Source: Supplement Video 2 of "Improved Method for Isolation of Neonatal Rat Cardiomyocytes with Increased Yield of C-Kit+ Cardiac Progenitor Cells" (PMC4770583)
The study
The authors dissociate hearts of 1- to 2-day-old Sprague-Dawley rat pups with enzymes and mechanical agitation, spin the cells on a two-layer Percoll density gradient, and culture the two resulting bands separately to compare them. Band 1 lies on top of the upper Percoll layer and is collected as the stromal fraction; band 2 lies between the two layers and is collected as the cardiomyocyte fraction.

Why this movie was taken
It is part of the description of the cultured fractions. By the text numbering it shows band 2 cells; a figure legend numbers the videos differently, so the band is not fully certain. Live, unlabelled cells, single panel, transmitted light, filmed with a digital camera on a Zeiss Axiovert S100. Cells were seeded on gelatin-coated plates in cardiomyocyte growth medium. The enzyme used, day of culture, frame interval and scale are not stated for this movie, and no clock or scale bar is visible.

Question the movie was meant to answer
What shape do the cells have, and do they show any movement or activity, and if so with what timing and where in the field?

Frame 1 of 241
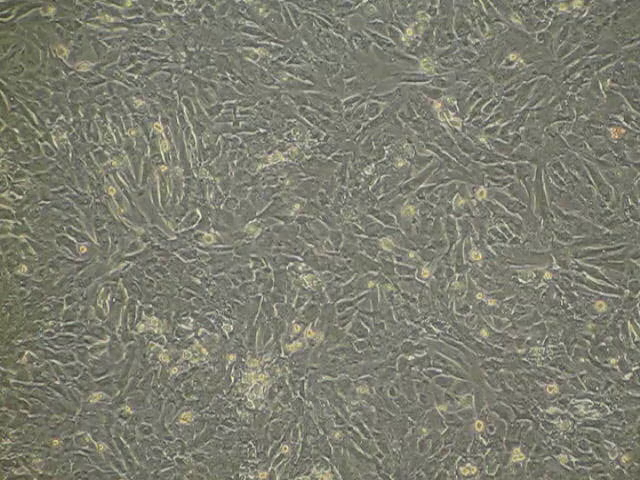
The neonatal heart cells have rebuilt themselves into a tissue-like sheet: they have attached to the gelatin, spread and grown together until almost no bare substrate remains. Many are elongated or spindle-shaped and lie side by side in locally aligned bundles that turn from one region to the next, while others are broader and polygonal, their thin bodies giving little contrast between bright edges. Small round, refractile cells, single or clustered, sit on the layer; these are probably loosely attached, dying or, in some cases, dividing cells.

If this is the cardiomyocyte band, many of these cells should be excitable. In neonatal rat cultures generally, some myocytes depolarize spontaneously, calcium entry triggers release from the sarcoplasmic reticulum, and sarcomeres shorten; gap junctions pass the excitation on, so a connected sheet can beat as one. Fibroblasts do not contract this way, though they can be pulled by neighbours. Shape alone cannot separate the two here, since no striations are resolved and spindle forms suit either type.

The movie therefore tests function: whether cells twitch, how regularly, and whether patches fire together or independently. One still frame cannot show beating, but the continuous contacts would allow coupling.

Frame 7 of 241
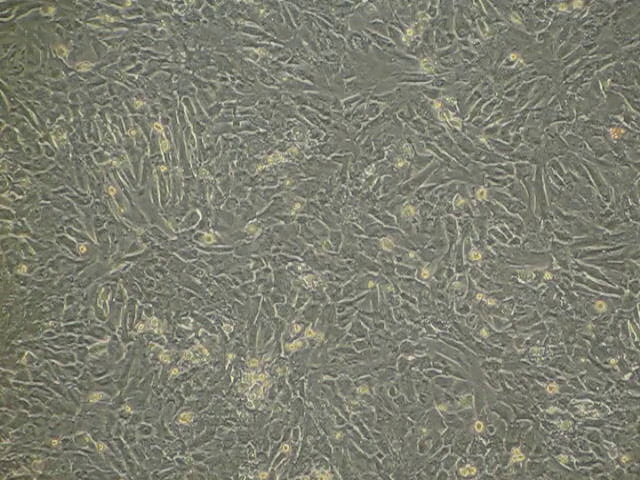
The sheet contracts. After resting in frames 1 to 3, cell edges across the field shift together, pass half their excursion near frame 4 and are nearly fully displaced by frame 6 or 7. The movement is small, about a quarter of a pixel in a typical patch and up to about one pixel in the strongest, well under a cell's width, so it is easily mistaken for a change in edge sharpness. Neighbouring patches move in different directions, some drawn together and others pulled apart. Stage movement would carry everything one way, so this is cells pulling on each other.

Working myocytes are the natural source: excitation admits calcium, the sarcoplasmic reticulum releases more, and sarcomeres shorten within a few frames. The movie shows only the shortening, not the calcium. Cells beside the round-cell clusters move most. The curved cell at the bundle's end and the spindle cells leading into it also shift, though these could be passengers pulled by contracting neighbours. One contraction gives no rhythm yet.

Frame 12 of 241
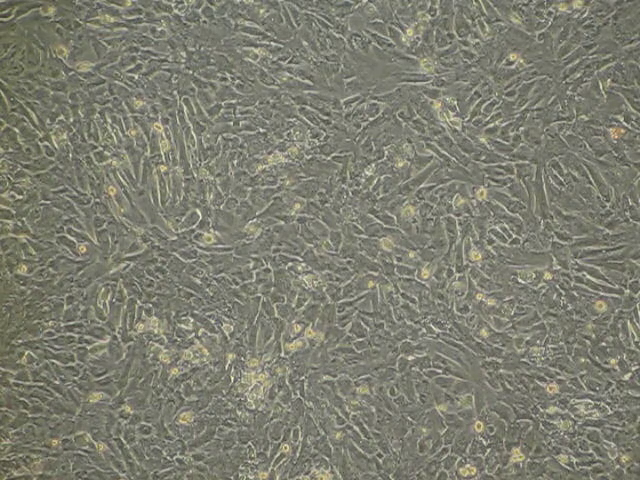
The sheet stays contracted. From frame 7 to about frame 10 the displaced cells hold nearly constant positions, and by frame 12 many have only begun to slide back. The spindle cells, the curved cell at the bundle's end and the patches beside the round-cell clusters are all still away from their resting places, so little changes between these frames.

Stillness here is therefore active tension rather than quiescence. In neonatal myocytes generally, force lasts as long as calcium stays raised near the filaments, and it falls as the sarcoplasmic reticulum pump and sodium-calcium exchange clear it; that is the probable reason for the hold, but calcium is not reported here. The near-simultaneous hold in separate patches suggests that they were excited together, which gap junctions between myocytes would explain. Mechanical pull alone could spread movement to immediate neighbours, but it would be expected to fade over the whole field. Slow crawling or spreading is not seen and would need far longer to show.

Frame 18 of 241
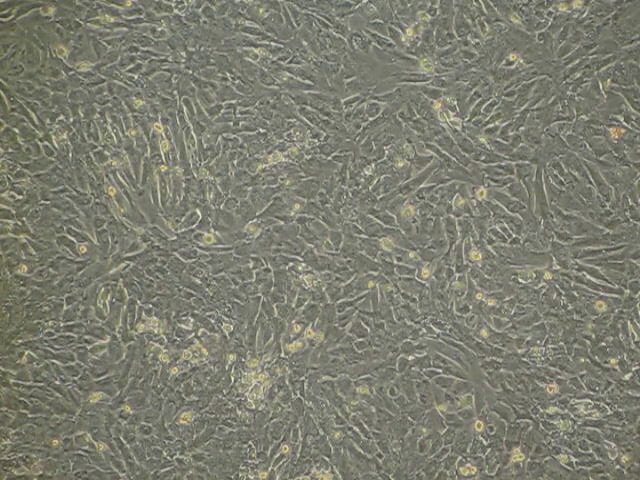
The sheet relaxes. Cells across the field slide back together, pass halfway near frame 15 and are mostly at their original positions by frame 18. The curved cell, the spindle bundle and the cells beside the round-cell clusters return to where they were at frame 1, which completes one contraction and relaxation.

The return is slower than the pull: the main rise took about two to three frames and the main fall about five. That asymmetry is typical of heart muscle, in which calcium release is abrupt while its removal and the detachment of myosin heads take longer. Cell contacts and adhesions to the gelatin probably also help to spring the layer back. The contracted state lasted about 11 frames at half height. Full recovery shows that the twitch was elastic, with no tearing of contacts. Contraction of this speed and reversibility points to working cardiomyocytes somewhere in the layer, and it weakens the idea of a purely stromal sheet. It does not show which individual cells are myocytes.

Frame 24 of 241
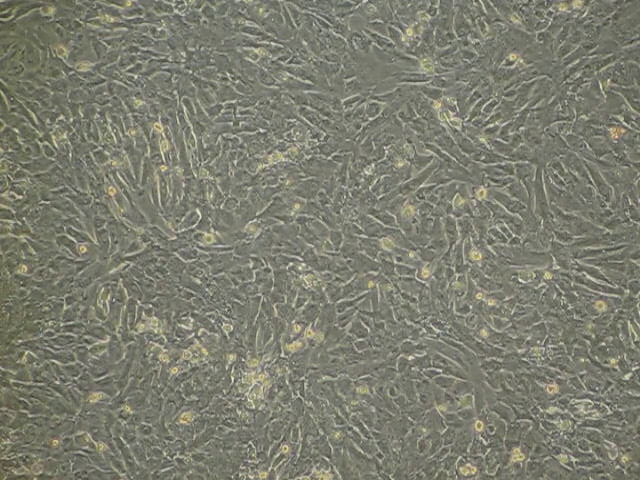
The sheet rests between contractions. Through frame 24 the cells hold the positions to which they relaxed, the curved cell, the spindle bundle and the round-cell clusters are back in register with frame 1, and the leftover movement is a few hundredths of a pixel. This is a diastole-like pause, and this stillness differs from the earlier hold because the cells now sit at resting length.

In spontaneously active neonatal cultures generally, the pause is when pacemaking cells drift back toward threshold through inward currents and calcium cycling. The movie cannot report membrane potential, so whether the trigger arises in this field or reaches it from elsewhere is unknown. One contraction has been followed from start to finish in 24 frames. If this is ordinary video rate, still a guess, the cycle would last somewhat under a second, within the usual range for neonatal rat myocytes, but a rate needs at least one more beat.

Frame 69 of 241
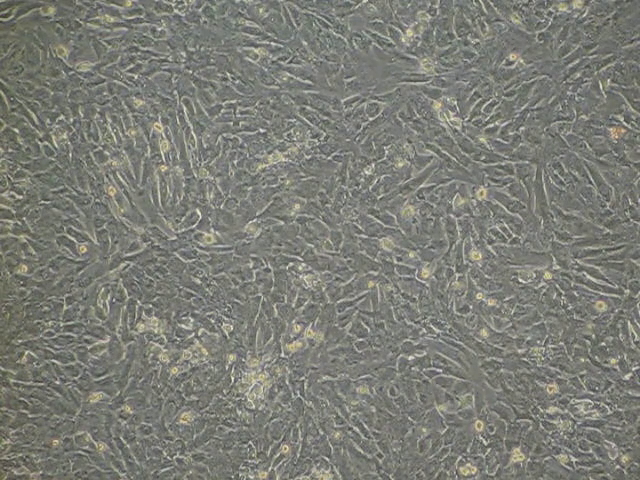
The sheet beats rhythmically. Two more contractions sweep the whole field, half complete near frames 26 and 49, each relaxing halfway about 11 to 12 frames later; frame 69 falls in the next rest. With the first, near frame 4, the intervals are 22 and 23 frames, and the size of the movement hardly differs from beat to beat.

The separate patches start in step, most within less than one frame of each other, and each repeats its own direction of pull. Confluent neonatal rat monolayers are known to synchronize and beat spontaneously [PMC5943481], and gap-junction coupling is the probable reason here. If this is about 30 frames per second, a guess, the rate would be near 80 beats per minute. The round cells on the clusters ride along with the beat, so most are attached to the layer. Regular spacing could suggest compression, but edges really shift in locally opposed directions and return gradually, which a picture refresh would not produce. Working, coupled myocytes are present.

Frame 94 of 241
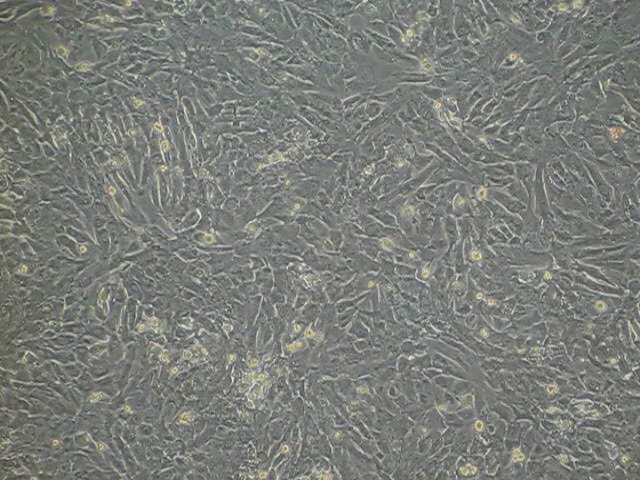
The sheet completes another beat and is at rest again by frame 94. The contraction is half complete near frame 72 and half reversed near frame 84, with the same size, hold and slower return as before, and it comes 23 frames after the last. Cells beside the round-cell clusters again move most, the broad, smooth, flat region least, and each patch repeats its direction.

Repeating the same pattern means that the same cells pull each time against the same anchors. Where neighbours converge, active shortening is probably strongest; where they separate, passive or weaker cells are probably being stretched. Stromal cells could be among those, since sheets containing many non-conducting cells can still carry excitation between heart cells [PMC6438583]. The layer recovers its resting shape with no contracture, retraction or opening of gaps, so calcium is probably cleared well enough between beats for the myofilaments to relax fully.

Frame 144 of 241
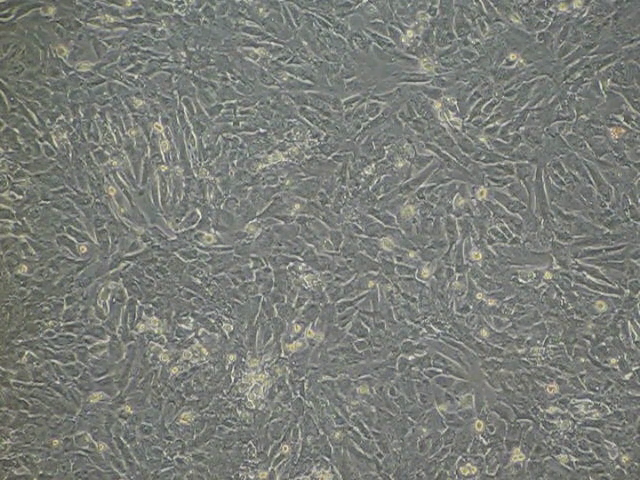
The sheet keeps beating, but its pacing loosens slightly. Contractions are half complete near frames 95 and 121, 23 and then about 25 frames after the one before, and each relaxes halfway about 11 to 12 frames later. Frame 144 is the end of the following rest. The longer interval is a pause of two frames or so before the second contraction, with no change in its size or duration.

Such variation fits a living pacemaker, whose drift to threshold varies a little from cycle to cycle, better than a fixed camera or compression interval. All patches take the delay together, so they still answer to one rhythm. The curved cell, the arched group and the round-cell clusters move with each beat and return. A blurred bright body also slides slowly one way into the arched group's outline without bending the cell borders there. It is probably loose material carried in the medium rather than a crawling cell. The sheet itself shows no lasting remodelling.

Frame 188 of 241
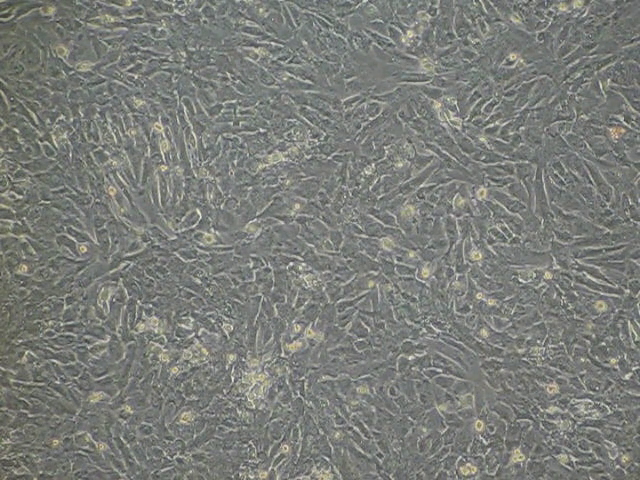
The sheet contracts twice more, half complete near frames 145 and 168, and lies relaxed at frame 188. The first comes about 24 frames after its predecessor and the second 23, so the rhythm is back near its usual spacing. Each contraction still lasts about 11 to 12 frames at half height and moves the cells as far as before.

That constancy argues against fatigue, alternating strong and weak beats, or progressive contracture over this stretch: calcium release and reuptake are probably matched from one cycle to the next. Synchrony is also kept, with no patch dropping a beat or firing on its own. The small excursion probably reflects a crowded layer glued to gelatin and to non-contracting neighbours, so that much of the force becomes tension instead of shortening. The changing texture at the arched group is a different matter. It comes from the blurred body still drifting across it, and it follows no beat.

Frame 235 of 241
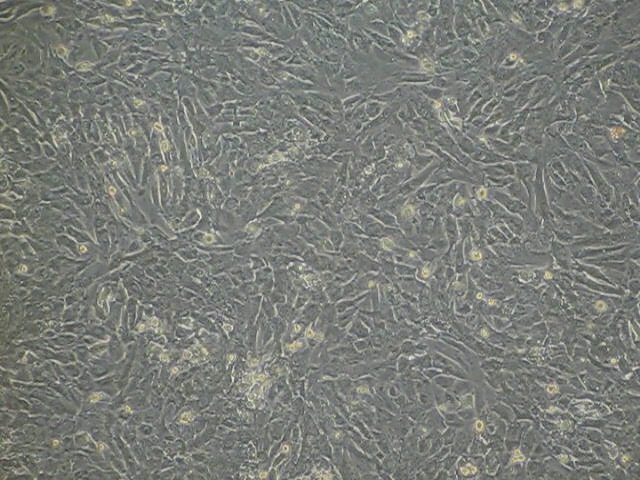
The sheet delivers two more beats, half complete near frames 191 and 214, and is relaxed at frame 235. The intervals are about 23 frames and the size and duration are unchanged, so the rhythm is steady late in the movie. The spindle cells, the curved cell at their end and the round cells move with each contraction and return.

No travelling wave can be resolved: most patches start within about 0.7 frame of each other. In coupled neonatal rat monolayers excitation probably crosses a microscope field faster than one video frame, so near-simultaneity is what gap-junction coupling would look like here, and the site of origin stays unknown. Contrast at the inner edge of the arched group changes because the blurred body has drifted there. Smaller loose bodies elsewhere move the same way at unequal speeds, which fits flow in the medium.

Sustained, synchronous beating favours the cardiomyocyte band, though myocytes can also contaminate a stromal fraction. Troponin staining would show what share of the cells contract.

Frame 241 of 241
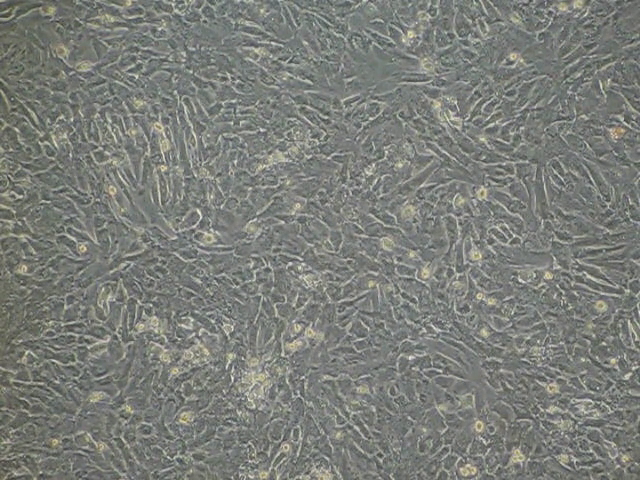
The movie ends with the sheet contracted. After the rest at frame 235, a new contraction begins, is half complete near frame 238 and is held at frame 241, so the last frame does not show resting length. The curved cell, the arched group and the cells beside the round-cell clusters are all displaced in the same directions as in earlier beats.

This is the eleventh contraction seen. The eleven onsets are 22 to 25 frames apart, 23.4 on average, and the last is about as large as the first. The layer has therefore kept its excitability, coupling and relaxation throughout, without visible crawling, retraction or contracture. Ten full relaxations were recorded; the eleventh falls after the end. Both spindle and polygonal regions move, but outlines cannot say which cells pull and which are pulled. The rhythm in seconds remains unknown because the frame interval is not stated.

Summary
Neonatal rat heart cells have attached, spread and joined into a nearly confluent sheet of spindle and polygonal cells in locally aligned bundles, and this sheet beats. Eleven contractions run through the whole field from frame 1 to 241, half complete near frames 4, 26, 49, 72, 95, 121, 145, 168, 191, 214 and 238. Each rises in two to three frames, holds, relaxes more slowly, and lasts about 11 to 12 frames at half height. The movement is tiny, a quarter of a pixel in a typical patch and up to about one pixel in the strongest, so it looks like flicker in single frames. Neighbouring patches pull in different directions, return to the same place and repeat the pattern each time. Calcium-triggered sarcomere shortening in myocytes, coupled through gap junctions, is the probable mechanism; the movie shows neither calcium nor junctions. The resting architecture is kept, without contracture, retraction or new gaps. Separately, a few loose bodies drift one way over the layer, one of them across the arched group.

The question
The movie answers both parts. Shape: elongated spindle and broader polygonal cells in a confluent layer, with scattered round, refractile cells on top, most of which ride along with the beat. Activity: rhythmic contraction every 23.4 frames on average (range 22 to 25), with steady size. It is synchronous: most patches start within about 0.7 frame of each other, and no patch keeps its own rhythm. Movement reaches most of the field, is largest beside the round-cell clusters and smallest in a broad, smooth, flat region. The frame interval is unknown; at a guessed 30 frames per second the rate would be about 77 beats per minute. The paper's other movie, a sheet of cobblestone-like cells, shows no such rhythm under the same measurement. Beating supports band 2, the cardiomyocyte fraction, but myocytes contaminating a stromal fraction could also beat.

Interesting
First, the whole field follows one rhythm despite its mixed shapes. Confluent neonatal rat monolayers are known to synchronize [PMC5943481], and sheets rich in non-conducting cells can still conduct [PMC6438583]. I am confident of the synchrony, but not of where the beat starts. Faster recording with a voltage or calcium dye would find the origin, and a gap-junction blocker should break the field into independent patches if coupling holds it together.

Second, the displacement is small and its direction changes over a few cell widths. Probably myocytes shorten against gelatin adhesions and passive neighbours, so that some areas are squeezed while others are stretched. Staining for troponin, vimentin and connexin 43 after filming would show whether converging patches are myocytes. Blebbistatin should stop the motion while sparing calcium transients.

Third, the drifting bodies all move in the same direction at unequal speeds, and the cell borders beneath them stay put. Cells or debris carried by the medium explain this better than crawling, although what the bodies are is not shown.

